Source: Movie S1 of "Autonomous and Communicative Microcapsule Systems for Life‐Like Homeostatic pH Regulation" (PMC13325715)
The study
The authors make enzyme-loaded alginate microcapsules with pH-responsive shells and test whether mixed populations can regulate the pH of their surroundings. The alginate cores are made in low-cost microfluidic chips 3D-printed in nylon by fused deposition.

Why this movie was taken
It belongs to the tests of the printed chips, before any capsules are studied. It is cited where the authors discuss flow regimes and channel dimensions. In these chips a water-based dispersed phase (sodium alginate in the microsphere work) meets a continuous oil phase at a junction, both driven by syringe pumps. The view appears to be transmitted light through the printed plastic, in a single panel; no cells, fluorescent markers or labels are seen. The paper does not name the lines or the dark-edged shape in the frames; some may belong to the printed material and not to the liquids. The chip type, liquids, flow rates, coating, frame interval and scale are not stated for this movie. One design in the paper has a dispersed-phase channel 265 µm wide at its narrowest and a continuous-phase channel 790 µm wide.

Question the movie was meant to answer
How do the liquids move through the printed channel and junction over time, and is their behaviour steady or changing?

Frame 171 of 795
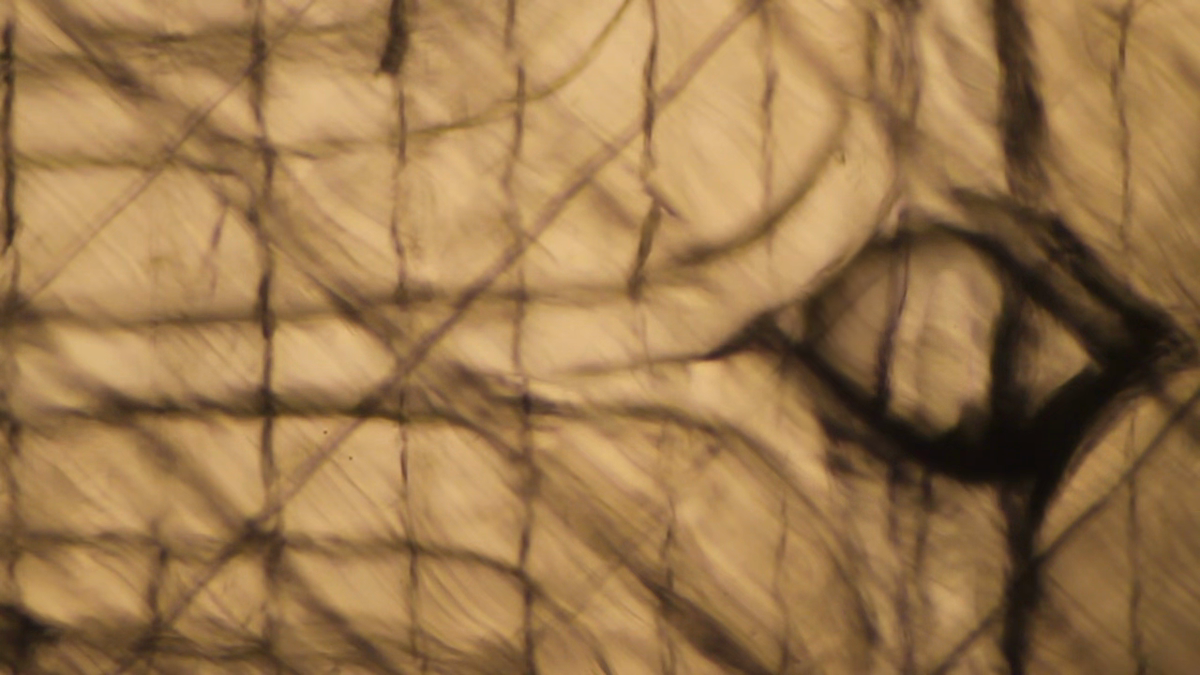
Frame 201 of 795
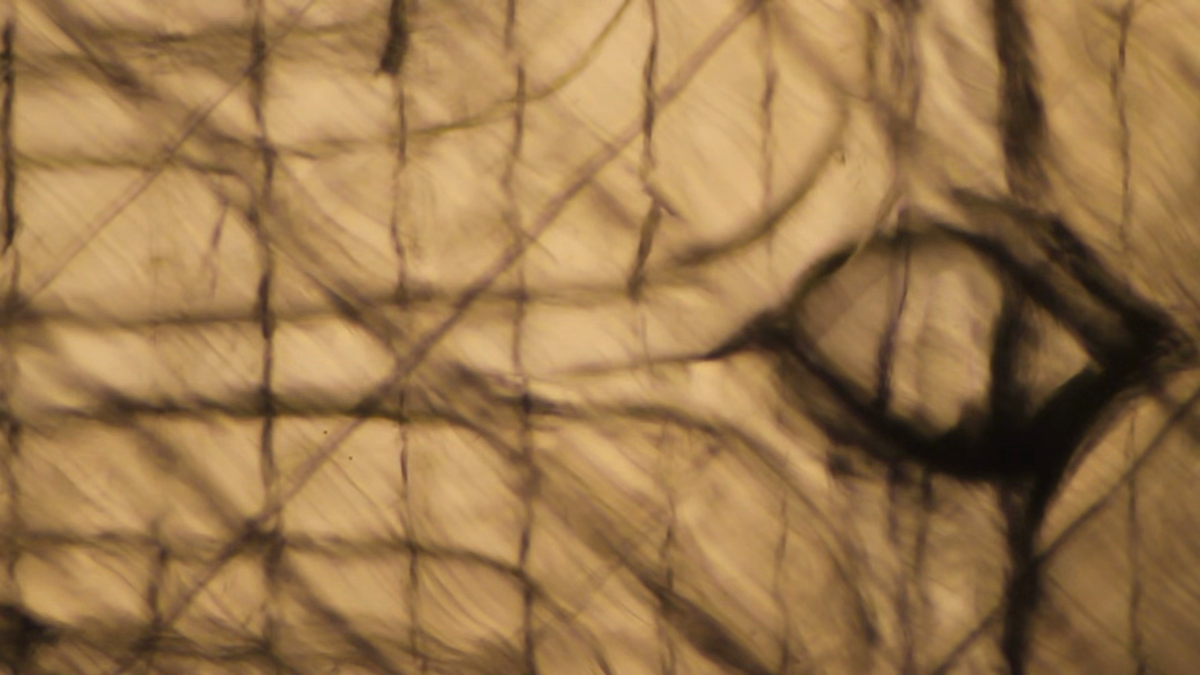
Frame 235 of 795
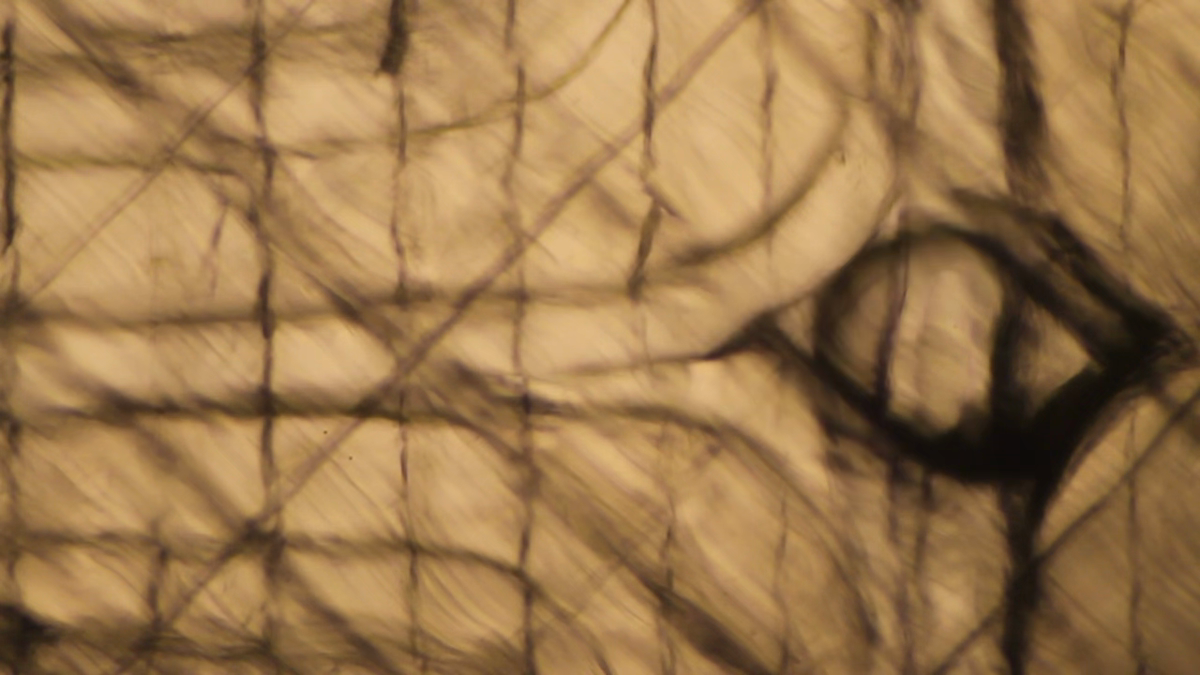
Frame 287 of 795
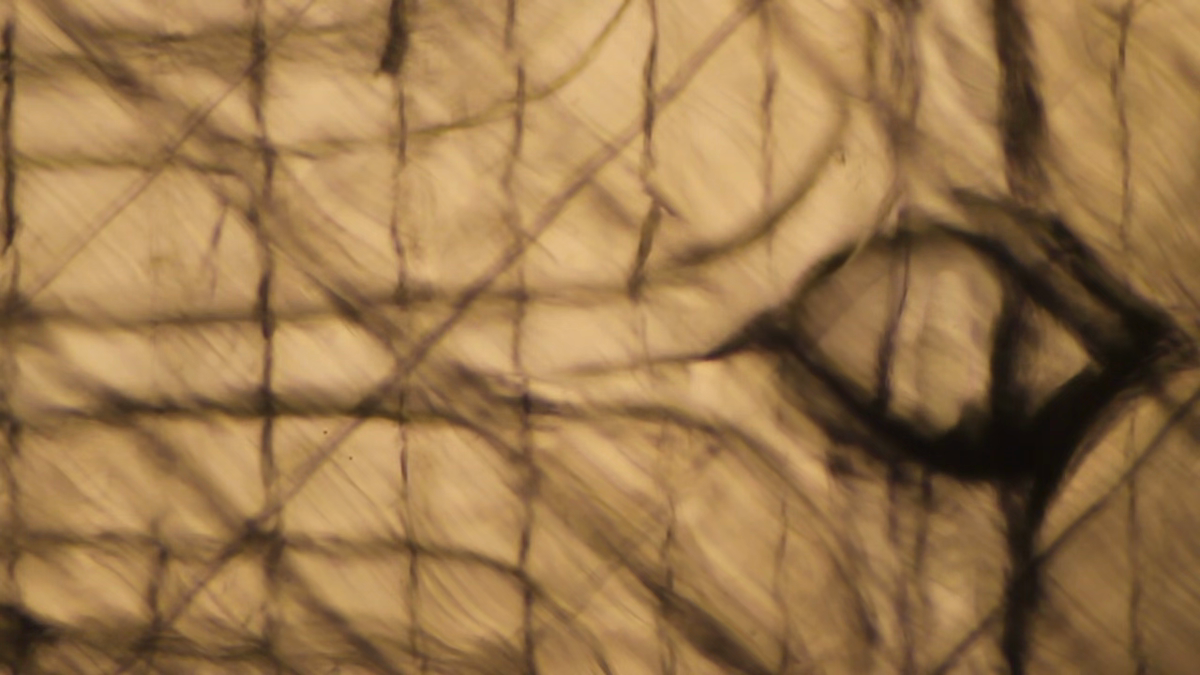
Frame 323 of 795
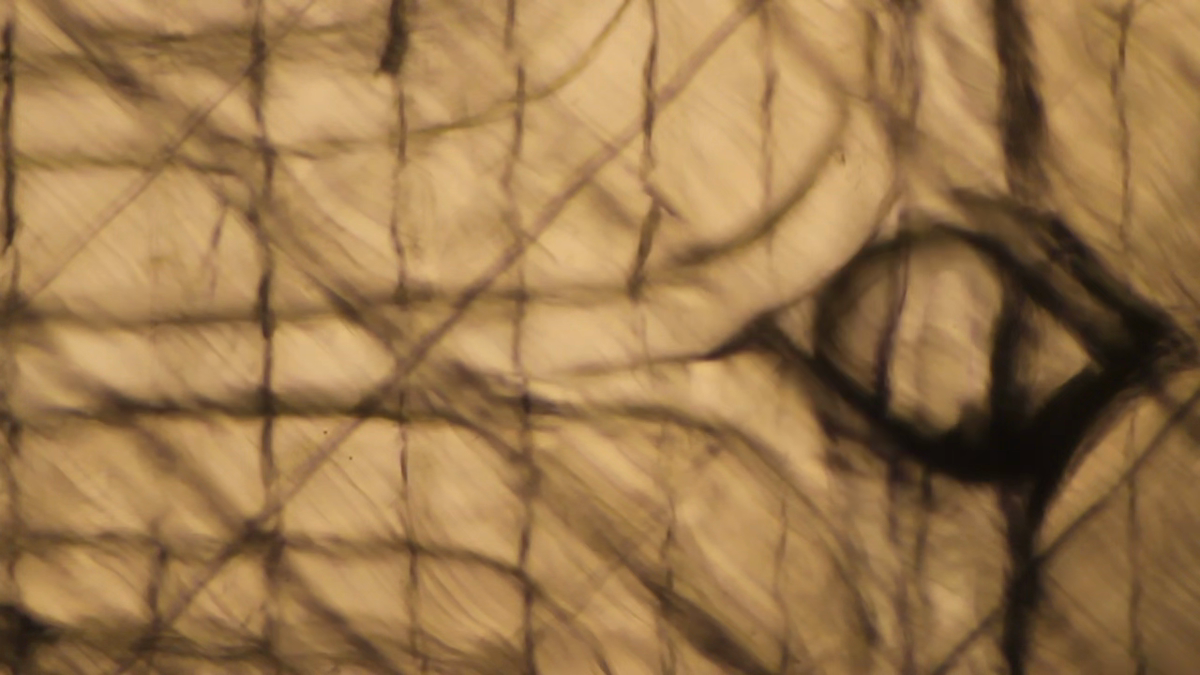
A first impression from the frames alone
The whole inlet body is squeezed sideways during each release, and its shoulder springs back when the tip recoils. Seen: in frames 137, 227, 318 and 749 the normally convex dark margin behind the leading flank flattens and moves inward, leaving a pale triangular gap outside it. The opposite margin also seems to lift slightly. At these times the tip is still full to the point. By frames 159, 235, 323 and 409 the shoulder is convex again and the tip is empty. In frame 318 the outlet body looks separate while the shoulder is still flat, so the shoulder probably recovers with the recoil and not before the break. Earlier notes treated the rear margin as fixed. Inference: this margin is partly a mobile interface. Oil pressure may squeeze it during escape, or a pressure drop inside may draw it in. The recoil may then be largely a redistribution of liquid from tip to shoulder, needing little backflow toward the pump.

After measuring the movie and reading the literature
Liquid body narrows and rebounds with every drop
In all nine drop releases filmed at this 3D-printed junction, the outline of the liquid body behind the drop moved slowly and then quickly inward on both sides and returned outward as its tip recoiled, so that outline is a moving surface and not fixed plastic.

What cannot be tested comes first: there is no dye, depth, scale or pressure record, so the cause of the squeeze and the volume of backflow stay open. The one balance that could be tried, projected area, does not support a near-complete exchange between tip and shoulder.

The movie shows a water-based body pushing leftward from its inlet into a flow-focusing cross and shedding a drop about every 87 frames. Figure 4A shows the same junction mirrored.

The motion itself is real, in nine of nine releases. The upper dark band moves inward by 17.6 px and the lower edge by 17.8 px, with event-to-event spread of 1 px or less, while a static edge nearby stays within half a pixel. The sides mirror each other (r = -0.97). The band travels and does not simply fade. Movie S3, the only one of five other movies with this junction, repeats it: in 55 of 570 decoded frames the tip is out in the channel, and the lower edge then sits about 11 px further in. S3 cycles are about 40-45 frames, for unknown reasons.

The timing needs correction. In all nine, the sides creep inward during filling and over 40% of the excursion is complete eight frames before the last pre-recoil frame. In five of nine that last frame already shows clear recovery; in four it is still at 0.90 or more of peak. In frame 139 the neck is still a thin line, so recovery can begin before a complete break; in 579 the neck is cut and the tip has barely retreated. Within two more frames recovery is 85-97% complete in all nine.

The simplest account is known physics, here inferred: the tip plugs the outlet, the body narrows by oil pressure or by liquid drawn into the drop, and interfacial tension rounds it afterwards. Filling, necking, pinch-off and pressure build-up are described for a restricted cross-junction (PMC10971894), and inward flow of outer liquid for step devices (PMC6534564). The passages read do not report the rebound of the upstream body.

The first reader's last inference, redistribution with little backflow, is only partly supported. Shoulder gain is 0.44-0.60 of tip loss in nine of nine releases, at two thresholds. Part of the remainder may leave with the drop, lie out of plane or go back up the inlet.

The source passages and Figures 2-4 do not mention the motion; the supplement was unavailable. It is a repeatable detail of ordinary drop formation, and a warning against reading the dark outline as part of the chip.

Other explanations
Fixed plastic changing contrast (about 3%): against, a discrete band travels 17.6 px in 9 of 9. For, stripes at the lower edge are plastic fibres seen through or refracting the moving edge, so lower distances are uncertain.
Drift, focus or compression (under 2%): against, static edge range 0.47 px; the small frame-difference spikes (for example frames 7 and 301) do not coincide with releases.
Oil pressing the sides in versus liquid drawn into the drop: undecided, perhaps both; the outline is the same and pressure was not recorded.
Flexing of the printed chip (about 5%): against, surrounding print lines stay dark in the temporal SD map. Compliance outside the view cannot be excluded.
Out-of-plane bulging, liquid leaving with the drop, or backflow for the unmatched half of the tip loss: none excluded.

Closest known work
Nearest paper opened, PMC10971894 (passages): squeezing in a restricted flow-focusing cross-junction. Same: filling, slow necking, fast pinch-off, oil pressure build-up when the thread occludes the junction. Left as new: the measured inward-and-outward motion of the body upstream of the neck, which the passages read do not report.
PMC6534564 (passages opened): EDGE emulsification. Same: under-pressure during drop growth brings outer liquid in beside the neck. Different: step geometry; no recoil-to-shoulder exchange in the passages read.
PMC5785494 (abstract opening only): tapered dispersed inlets at a cross-junction, Laplace pressure at breakup. It may be closer; not opened.
PMC9267582 (abstract opening only): alginate drops in a coaxial channel, growth, squeezing and pinch-off.

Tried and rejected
The first axis tip tracker jumped between a plastic bar and the tip; not used. Difference masks were clipped at their boxes and inflated areas; replaced by outlines against a brightest-over-time background. Those lower outlines hit the 440 px limit near peak squeeze (which would underestimate shoulder gain), tip area is cut at x 690, and fibres interrupt the edge, so the 0.44-0.60 ratio is rough. Only every second frame (every ninth in S3) was decoded, so neck break and recovery are ordered to about two frames. S3's right-hand apex was tried as a backflow gauge: a slow change over the movie, unexplained, and no obvious per-drop signal; this neither shows nor excludes backflow. One literature search returned nothing relevant.

